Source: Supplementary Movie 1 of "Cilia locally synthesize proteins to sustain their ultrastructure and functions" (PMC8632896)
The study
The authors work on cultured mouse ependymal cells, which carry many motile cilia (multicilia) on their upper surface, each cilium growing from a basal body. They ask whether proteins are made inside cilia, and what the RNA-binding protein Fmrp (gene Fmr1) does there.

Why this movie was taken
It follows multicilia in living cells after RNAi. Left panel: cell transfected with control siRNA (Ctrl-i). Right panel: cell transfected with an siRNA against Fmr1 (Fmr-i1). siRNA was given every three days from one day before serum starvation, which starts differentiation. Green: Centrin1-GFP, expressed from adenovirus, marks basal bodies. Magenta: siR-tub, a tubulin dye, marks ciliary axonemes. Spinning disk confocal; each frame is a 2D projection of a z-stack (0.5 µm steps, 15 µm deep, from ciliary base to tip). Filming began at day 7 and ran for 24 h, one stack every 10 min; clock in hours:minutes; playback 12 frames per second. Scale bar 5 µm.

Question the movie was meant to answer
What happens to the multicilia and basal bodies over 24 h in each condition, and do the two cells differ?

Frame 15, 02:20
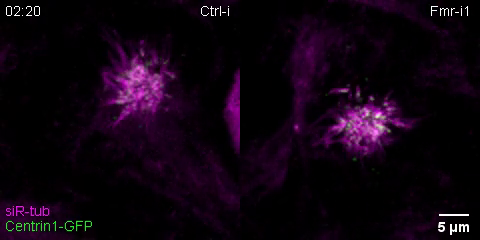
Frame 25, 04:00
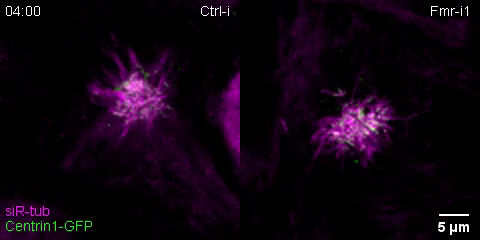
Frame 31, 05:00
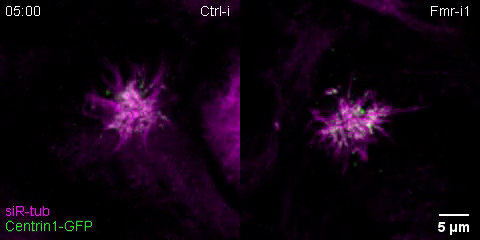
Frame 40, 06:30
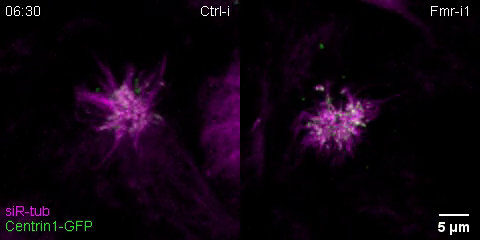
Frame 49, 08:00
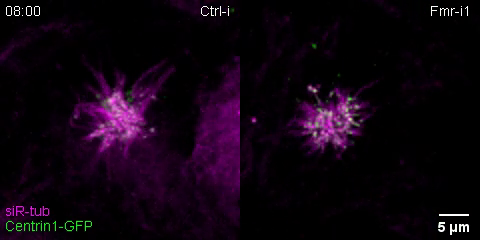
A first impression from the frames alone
Looped control cilia with a Centrin1-positive spot or bar held at their far end. Seen: cilia on one flank curve into a hook or nearly closed loop, clear at 03:20-05:20 and again at 06:50-08:10, with a pale dot at the far end. From about 12:20 to 17:50 a short pale bar lies at the tips of cilia on the same flank, often across them. Known: Centrin1 marks basal bodies at the ciliary base, so signal at a tip is unexpected. Inference: these cilia may hold a shed cilium with its basal body, their tips may be joined, or an outlying basal body may carry a cilium bent back toward the tuft. The notes do not mention the loop. If control cilia hold shed basal bodies, Centrin1 outliers cannot count as a knockdown effect.

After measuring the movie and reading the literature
Stray Centrin1 spot beside a control cilia tuft
In one control cell, one Centrin1-positive dot, later seen with a short tubulin rod, stays about 7 µm from the tuft centre for 17 hours and travels with it; an outlying basal body with its own cilium fits best, but its height in the cell is not proven.

The test that would settle this, the spot's height in the raw z-stack, cannot be run here. What follows concerns one spot in one control cell.

Centrin1-GFP should mark basal bodies at the foot of cilia, so a Centrin spot at cilium tips would be surprising. The first reader saw looped cilia on the left flank of the control tuft with a pale spot, later a bar, at their far end.

The spot is real. It appears by frames 5-9 and is followed to about frame 111, 01:20 to 18:20. Its green (median 33) exceeds the 95th percentile of equally red pixels in 85 of 103 frames, so it is not tubulin overlap. It stays 7.2 µm from the patch centre, 3.4 µm beyond the edge, and accompanies the patch (position correlation 0.94 and 0.97), although frame-to-frame steps correlate only moderately (0.62 and 0.40). It probably belongs to, or is held by, this cell.

The geometry needs correcting. In enlarged frames the spot lies inside the loop, not at its end, and the outer arc has no clear green. The later bar is a short siR-tub rod with Centrin at its lower end, overlying neighbouring cilia. That is how one basal body with its own short or tilted axoneme would look; the loop would be neighbouring cilia curved in projection.

Fig. 5f prints x-z views of this cell. Of four times when the spot is tracked, 11:10 shows a pale streak at about its x position, at basal-body height; 16:20 shows only a faint edge; 02:50 and 07:30 resolve nothing. Also against firm docking, the spot jitters more (0.32 µm) than the solitary Fmr-i1 dot (0.145 µm), with other control tracks at 0.16-0.29.

I commit to an outlying ciliated basal body at about 55%. A loose cilium with a Centrin-bearing base caught in the tuft remains possible (about 25%); the paper found only 0.3% of sheared shafts kept both transition-zone and basal-body markers. A Centrin-positive central-pair foot is known in these cells but lies at the ciliary base.

The paper prints the structure without remark in any passage read, and scores live cells by ciliary shortening in 60 cells per condition, not by stray dots. The first reader's caution holds for this cell only: Centrin outliers occur in a control, so a stray dot alone is not evidence of knockdown. What is new is one 17-hour track; docking, identity and cause are untested.

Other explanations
1. Detached ciliary fragment (axoneme with basal body or central-pair foot) caught among the cilia (about 25%). For: extra jitter, rod across cilia. Against: 17 h near-constant offset; suggestive x-z height at 11:10; in the source paper only 0.3% of mechanically sheared shafts carried both Cep290 and Odf2. Spontaneous loss may differ. Test needed: raw z, fast imaging; not available.
2. Parental centriole or primary cilium of this cell, or of an overlapping neighbour (about 12%). For: dot plus short tail. Against: accompaniment of the patch disfavours a neighbour; a parental centriole of the same cell cannot be told apart without markers.
3. True ciliary-tip Centrin, joined tips, or elongated Centrin-positive central-pair foot (about 5%). The foot lies in the lumen at the ciliary base; the loop's arc has no clear green.
4. siR-tub bleed-through, compression colour error or debris speck (about 3%). Against: matched-red test (85 of 103 frames) and persistence.

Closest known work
Nearest: PMC8632896 (source; passages and Fig. 5 opened). Same cell is printed in Fig. 5f, unremarked; the paper also reports sheared shafts almost never keep a basal body. Left as new: only the 17 h track of this one spot.
- PMC11781205, PMC7904937 (opened, passages): Centrin and Cep131 mark a central-pair foot/foundation from basal body into ciliary base in mouse ependymal cells, several µm long after Pcm1 loss. Same cell type and marker; differs in position (base, not flank).
- PMC6699714 (opened, passages): live imaging of whole primary-cilium shedding. Differs: primary cilia, no Centrin-bearing piece held on a tuft.
- PMC12218126 (opened, passages): ependymal basal bodies and cilia by cryo-ET; no outlying basal body in the passages read.
- PMC10933483 (not opened, abstract only): live imaging of Centrin2-labelled basal-body arrays in tracheal cells.
I found no paper following a stray ciliated basal body beside an ependymal patch for hours; the search was limited to the titles and abstracts returned.

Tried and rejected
- Bleed-through: rejected by matched-red comparison, 85 of 103 frames.
- Independent neighbour or drifting debris: disfavoured by accompaniment, with step correlation only 0.40-0.62.
- Jitter as docked-versus-floating test: first version mixed whole-pixel and sub-pixel tracks, redone; leans against firm docking, not decisive.
- Ray lengths for which end the spot occupies: contaminated, not used.
- Outlier counts outside the patch: control 2.7-4.5 per frame, Fmr-i1 6.3-7.0; one cell each, display-scaled channels; no knockdown inference.
- x-z height at 02:50: added on checking; nothing resolved.
- Movie 2 as control: no Centrin.

